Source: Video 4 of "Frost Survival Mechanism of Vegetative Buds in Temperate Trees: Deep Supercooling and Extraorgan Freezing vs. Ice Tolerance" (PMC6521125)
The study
The authors collected twigs of 37 temperate woody species in midwinter near Innsbruck, Austria, cooled them under control, and compared where and when ice forms in and around the vegetative buds.

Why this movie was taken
It is the example for silver birch (Betula pendula), identified from the file number and text; the frames carry no labels. A twig piece about 3 cm long with a terminal bud was cut lengthwise and laid cut face up in a freezer cooled at about 4 K/h. Ice-nucleating bacteria were applied by a wet yarn to a cut in the stem. An infrared camera recorded 15 images per second. A reference taken just before freezing was subtracted, so grey level should show temperature change; brighter presumably means warmer, from heat released as water freezes. Single panel; no clock, temperature, scale bar or colour scale is printed. The orientation of the twig is not marked, and playback speed is not stated.

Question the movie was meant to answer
Where on the cut twig does a heat signal appear during cooling, and how does it spread over time?

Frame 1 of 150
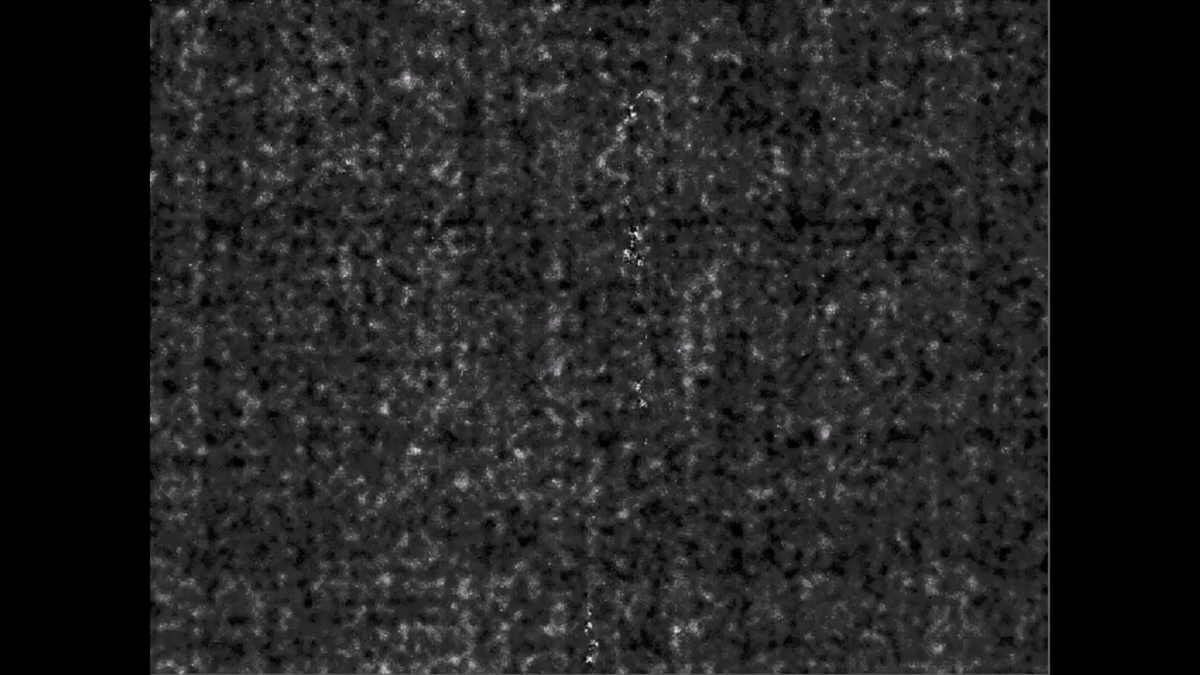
A birch twig in winter is a water-conducting stem topped by a dormant bud, in which overlapping scales enclose the shoot tip and its preformed leaves. Water fills the xylem, the cell walls and spaces of bark and pith, and the living cells themselves. Such water can supercool, staying liquid below its melting point until something starts a crystal. Here ice-nucleating bacteria, whose surface proteins template ice, should start freezing at the stem cut. In woody plants generally, ice then spreads outside the cells, fastest along the xylem, while living cells survive by losing water to that ice or by staying supercooled. In some species a barrier at the bud base keeps ice out of the shoot tip. The experiment probes how far ice travels here, because each freezing region releases heat.

At this moment the tissue has no detectable freezing: the subtracted image holds only scattered noise, with no coherent warm patch or front. The water in the stem and bud is therefore probably still liquid and supercooled. Faint, broken lines running lengthwise and converging at one end probably trace the edges of the twig and bud, but they are too weak to identify tissues or count as freezing.

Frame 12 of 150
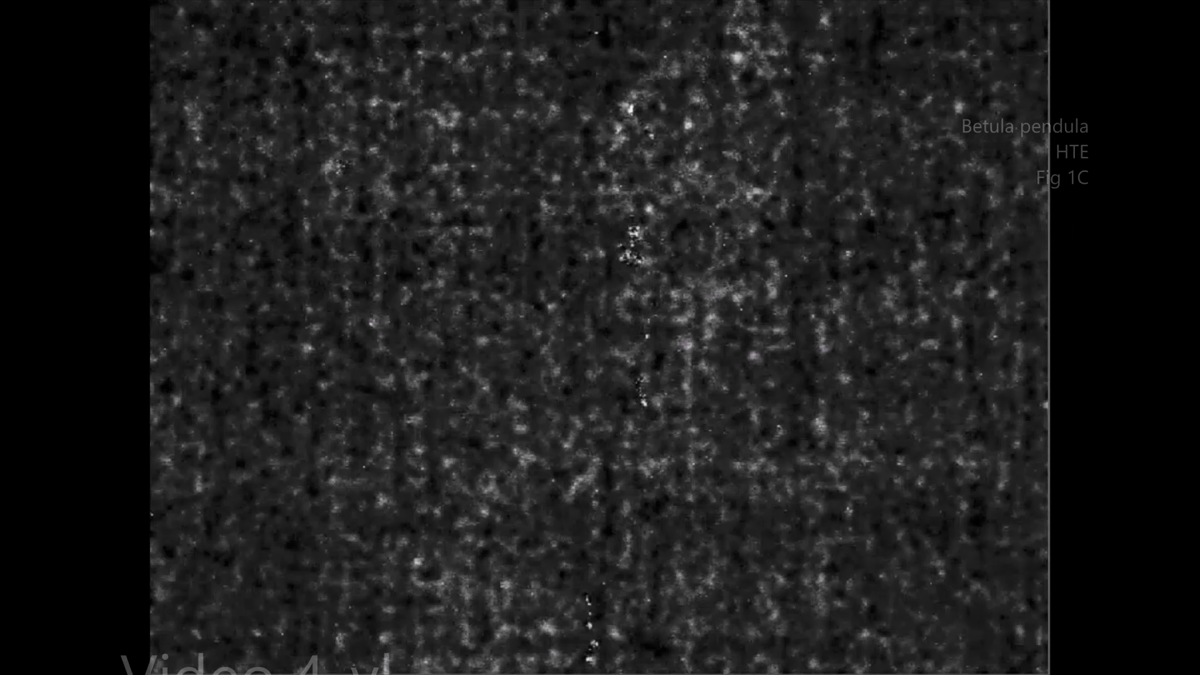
The birch tissue still shows no sustained freezing, so most of its water is probably still supercooled. The label now fading in confirms *Betula pendula* and names the event to expect, "HTE". This is presumably the high-temperature exotherm, which in woody plants is the heat released when water outside the living cells freezes, mainly in the xylem and cell walls.

One place may be the exception. A narrow lengthwise strip at one end of the view, probably part of the twig, briefly read cooler than the reference, as expected for tissue still losing heat to the freezer. It then lost that deficit and now looks marginally brighter than its surroundings. That could be the first heat from ice entering there, but it barely exceeds the flicker and has no advancing edge, so a drift in the subtracted baseline explains it equally well. A front spreading from this strip would decide between them.

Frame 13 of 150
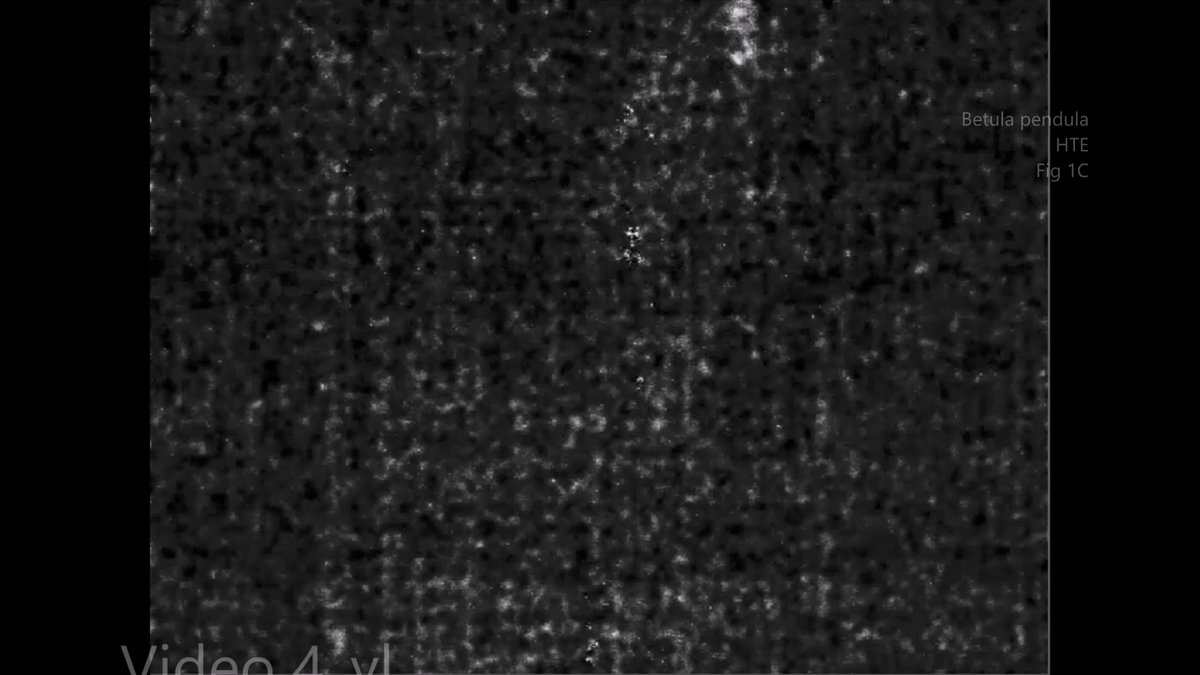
The birch twig shows one local warm patch, but it cannot yet be called freezing. A compact, lengthwise patch at the edge of the view, at the end where the strip had looked marginally warmer, now stands clearly above the flicker.

When supercooled water crystallises, its latent heat warms the tissue faster than the freezer can remove it, so a frozen site should jump from its resting level and stay warm. This strip instead climbed over several successive exposures from well below the reference to above it. That course fits a slow swing in the temperature of a thin, exposed tissue edge, or drift of the subtracted baseline, at least as well as ice. Weak heat arriving from ice out of view could also rise gradually.

The patch's narrow shape would suit ice in the xylem, where continuous water-filled conduits give crystals an open path, but it would equally suit a tissue edge. It therefore does not show which end is the stem. The rest of the twig and the bud show no coherent warming, so their water probably remains supercooled. If the patch is ice, it should stay warm and lengthen along the axis.

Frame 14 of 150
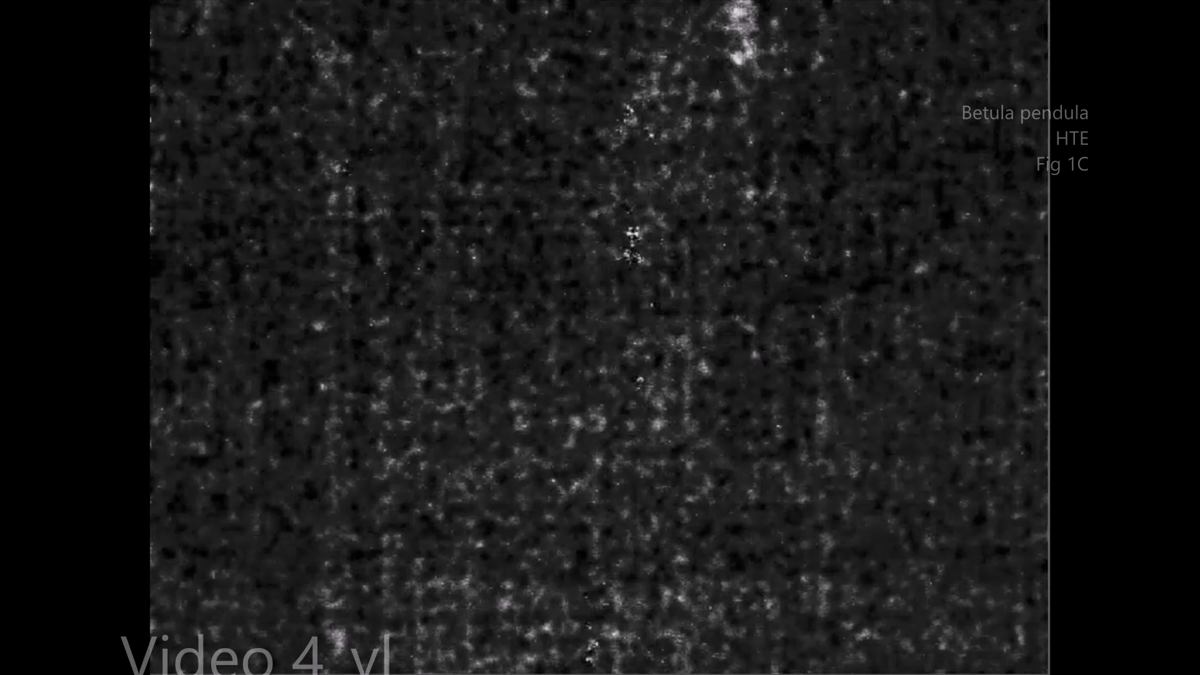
The birch twig shows no new freezing here, and the interval cannot tell us whether anything in the tissue changed. The warm patch keeps the same outline and brightness, but so does every speck of background noise, while only the caption moves. Independent infrared exposures would differ in their noise, so this is almost certainly the same thermal image shown twice.

The patch's persistence therefore adds no support for ice in the xylem, and its lack of advance is no evidence of a barrier or a stalled front. Because the strip had climbed gradually from below the reference, a slow swing at a tissue edge or baseline drift remains at least as likely as freezing. The rest of the twig and the bud give no coherent heat signal in that image, so their water is probably still supercooled. The next genuinely new exposure should show whether the warmth holds and extends along the axis, as a spreading ice front would.

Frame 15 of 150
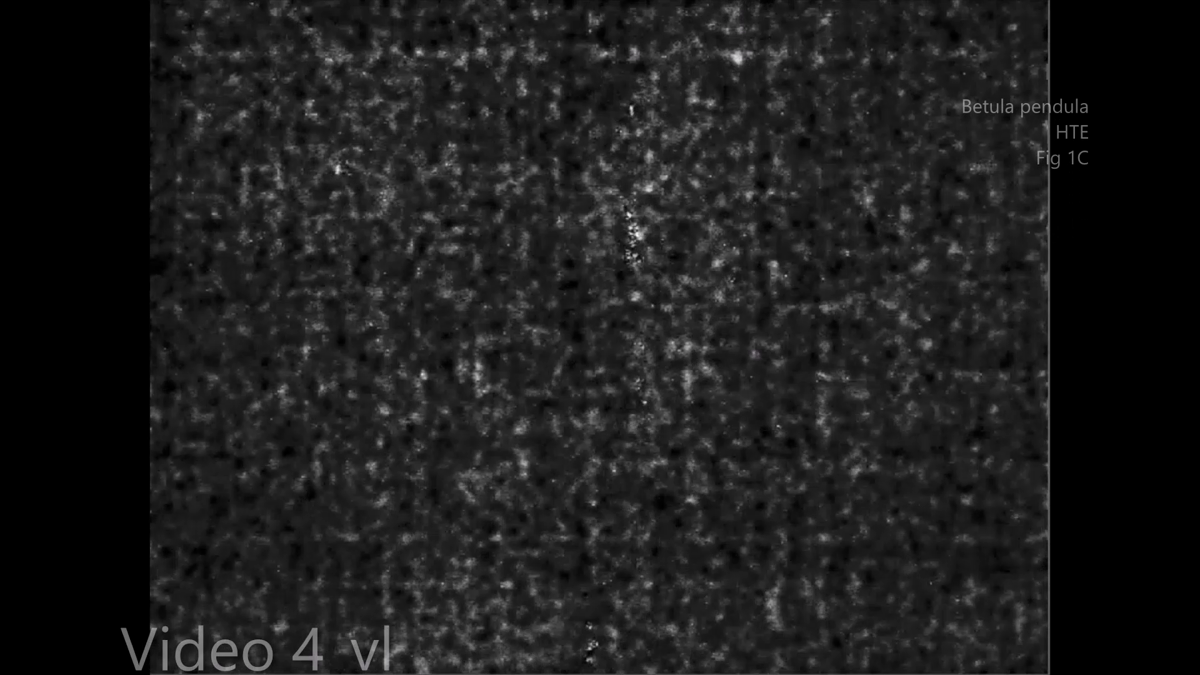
The birch twig still gives no sustained sign of freezing, so most of its water is probably supercooled. In this new exposure the warm patch has lost most of its excess over the surroundings, and no warmth has moved along the axis. A strip that climbs from below the reference, peaks and then falls again behaves like a temporary temperature swing or baseline drift, not like tissue that has begun to freeze.

Heat physics supports this. Heat takes seconds to diffuse out of a millimetre of wet tissue, and freezing xylem keeps releasing it as more water crystallises, so real freezing should outlast a brief peak if playback is near real time. If the movie is sped up, a tiny local freezing event could have come and gone.

The twig's orientation therefore remains open. The slightly brighter flicker elsewhere has no coherent front, so nothing yet shows ice arriving from the treated stem cut.

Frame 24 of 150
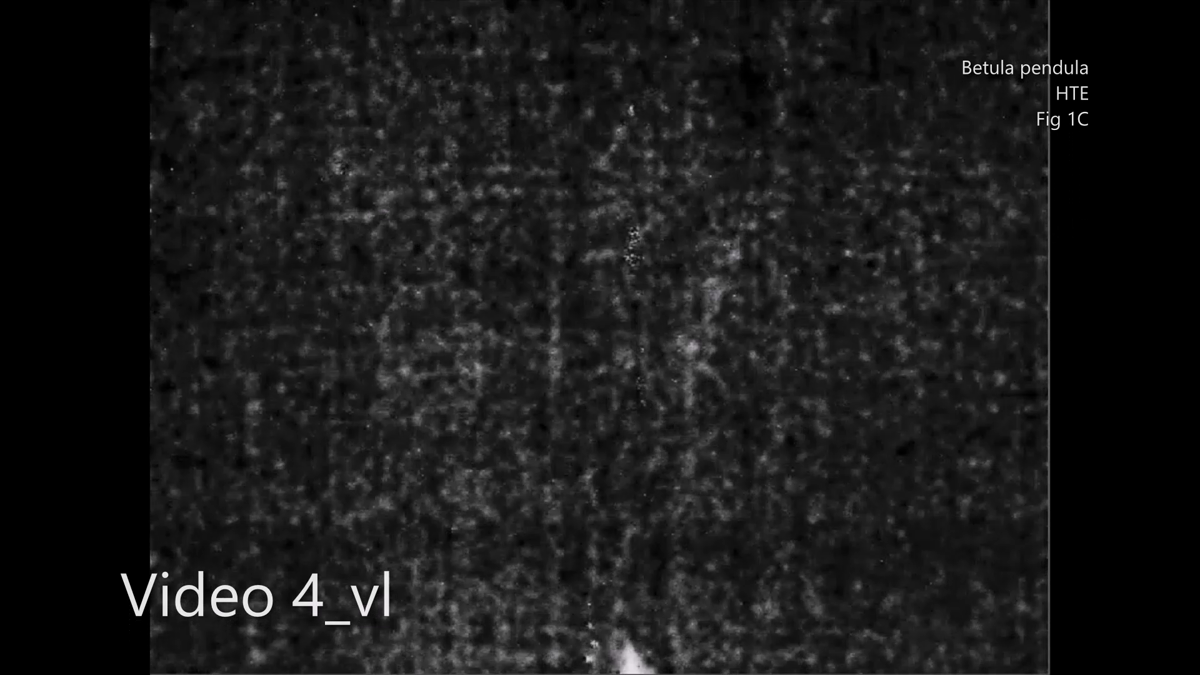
Ice has now very probably started to spread into the visible birch tissue. A compact wedge at one edge of the view turns much warmer than anything else in the field. It was absent two frames before, and this abrupt onset fits supercooled water: once crystals arrive, they grow at once and release latent heat faster than the freezer removes it.

The wedge narrows to a tip pointing into the view, as expected if ice leads along one axial path, probably xylem, while warmth or ice spreads sideways behind it. That end is therefore probably the stem side, with ice coming from the treated cut out of view. The wedge still rests on essentially one thermal image, so its advance is not yet shown.

A faint lengthwise band farther along the presumed twig is not new: the same place already stood slightly above its surroundings in several exposures before the wedge appeared. It is therefore probably a fixed edge of the twig or bud rather than early freezing. The strip at the opposite end has fallen below the reference again after its brief warm peak, so it gives no evidence of freezing either.

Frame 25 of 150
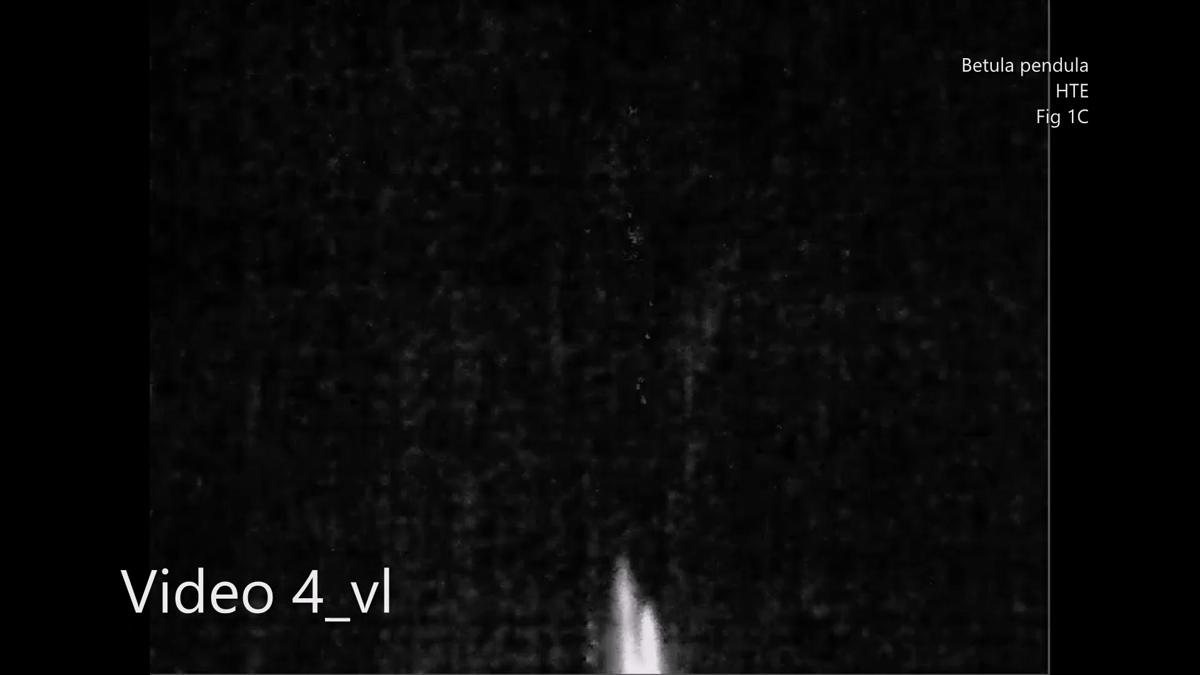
Ice is now advancing along the birch stem. Between two clearly different exposures the warm wedge has grown several-fold in length while widening much less, confirming the spread I could not show before. Heat diffusing through tissue alone would blur outward more evenly, so crystals are probably growing axially through supercooled water and releasing heat as they go.

The front has two prongs, one ahead of the other. In a stem cut lengthwise, the xylem cylinder appears as a strand on each side of the pith, so ice is probably running up both strands, slightly out of step. Two neighbouring paths within one strand could look the same. The prongs merge toward the presumed stem side, where heat or ice has had longer to cross between them.

The faint band farther along dims with the background, probably because the grey scale was reset to the stronger signal, so it gives no evidence of separate freezing. Tissue ahead of the prongs probably remains supercooled.

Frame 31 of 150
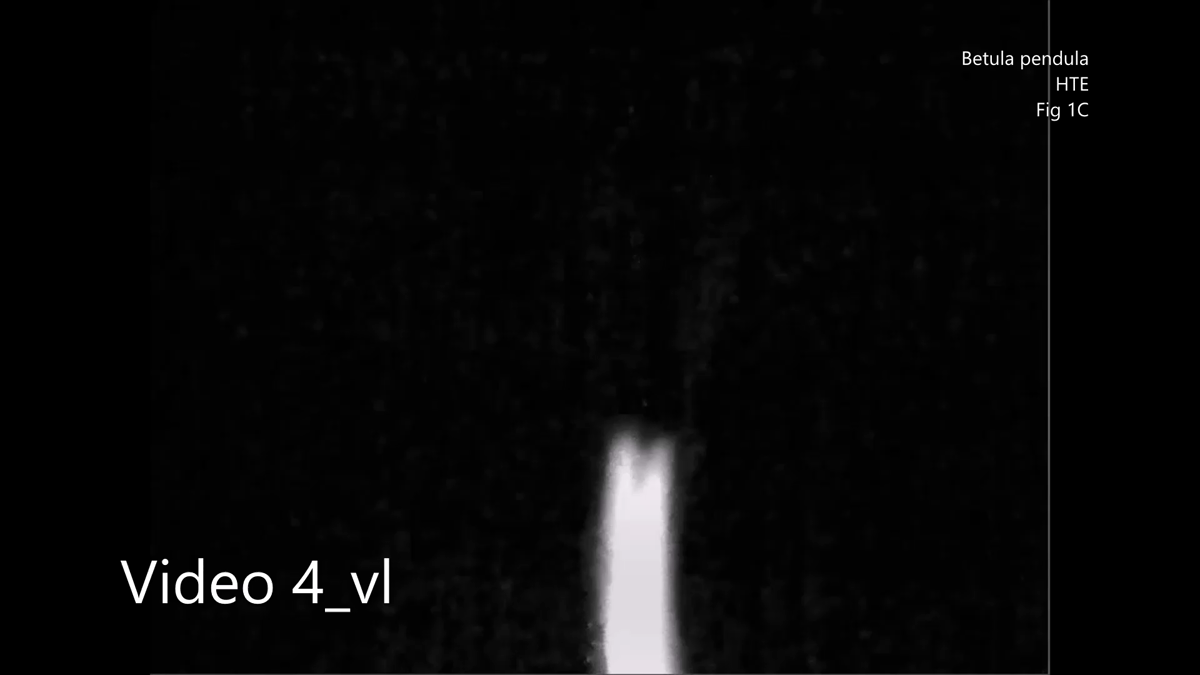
Ice has continued up the birch stem, and its two leading strands are now nearly level. The prong that lagged caught up and the front turned blunt, with a shallow notch between the tips. This strengthens the reading of xylem on either side of the pith, since the prongs also sit farther apart than before. The cooler notch is probably pith that has not yet frozen or warmed. Behind the front it fills in, either by ice crossing from the xylem or by heat conduction, which the thermal signal cannot separate.

Advance was quick at first, then both prongs gained much less ground in the last new exposure. Narrower conduits or a more tortuous path toward the bud could slow ice, but uneven image spacing could too, so this is not evidence of a barrier. The column also widened and stays warm along its length, consistent with continued freezing and heat or ice moving outward toward the bark. Nothing ahead of the front shows a coherent rise, so the bud's water probably remains liquid.

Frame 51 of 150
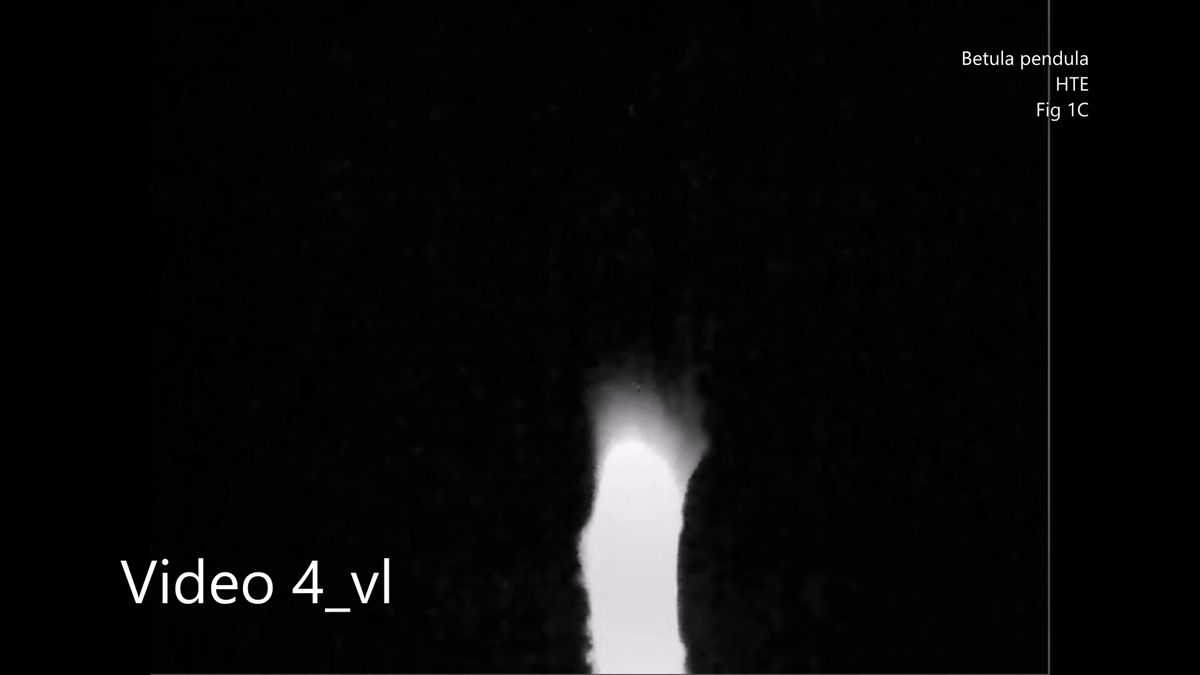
Ice has advanced only a little farther along the birch stem and then probably stopped, at what is likely near the base of the bud. Early in this interval the two strands gained about a fifth of a stem width, against more than one stem width in the previous interval. The strongly warmed core then filled the notch between them and rounded off, and its tip gained nothing more. Beyond it only a soft gradient of warmth creeps ahead, ever more slowly, as expected if heat conducts from frozen stem into unfrozen bud tissue. Slow freezing there could look similar.

Behind the front, the warm column widens by about a quarter until it meets sharp, steady edges, probably the bark surface. A small bulge on one flank could be a leaf scar or node. On the other flank the warmth flares outward beside the front, perhaps into the base of the bud scales, by conduction or by ice.

I earlier declined to read the slowing as a barrier; its persistence now makes one more plausible. In a birch relative, green alder, thermal imaging of cut twigs showed the ice wave passing through the stem and stopping below a supercooled bud (PMC6618773). In spruce the tissue below the bud has thick walls and no spaces between its cells (PMC5725666). This signal alone cannot identify the cause in birch.

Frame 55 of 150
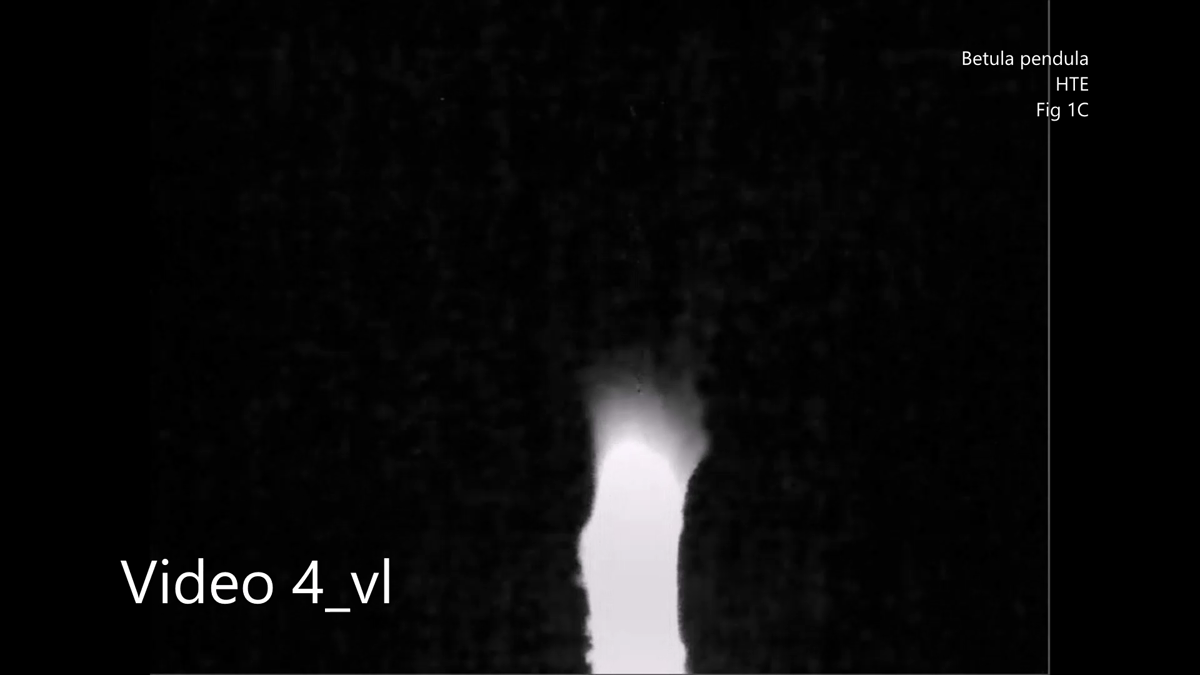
Ice in the birch stem holds its position at the probable bud base. The strongly warmed core keeps the same rounded tip, and the softer warmth ahead gains no clear ground beyond what a general brightening of the field explains. The background noise differs between exposures, so these are new thermal images rather than a repeated one, and the stall is real over this short interval. The stem behind stays strongly warm, but its signal is at the display's ceiling, so neither continued crystallisation nor modest cooling can be read from it.

The steady gradient ahead fits heat conducted out of the frozen stem and lost to the cold air about as fast as it arrives. Ice growing through supercooled bud tissue should instead push a new warm edge forward, and none appears. This modestly favours conduction over slow freezing, though very slow ice growth could be missed. Most faint wisps farther along the bud brighten together with the background. The one along the flank stands slightly above it, but was already there before the stem froze, so it probably marks a tissue edge and is not evidence of freezing.

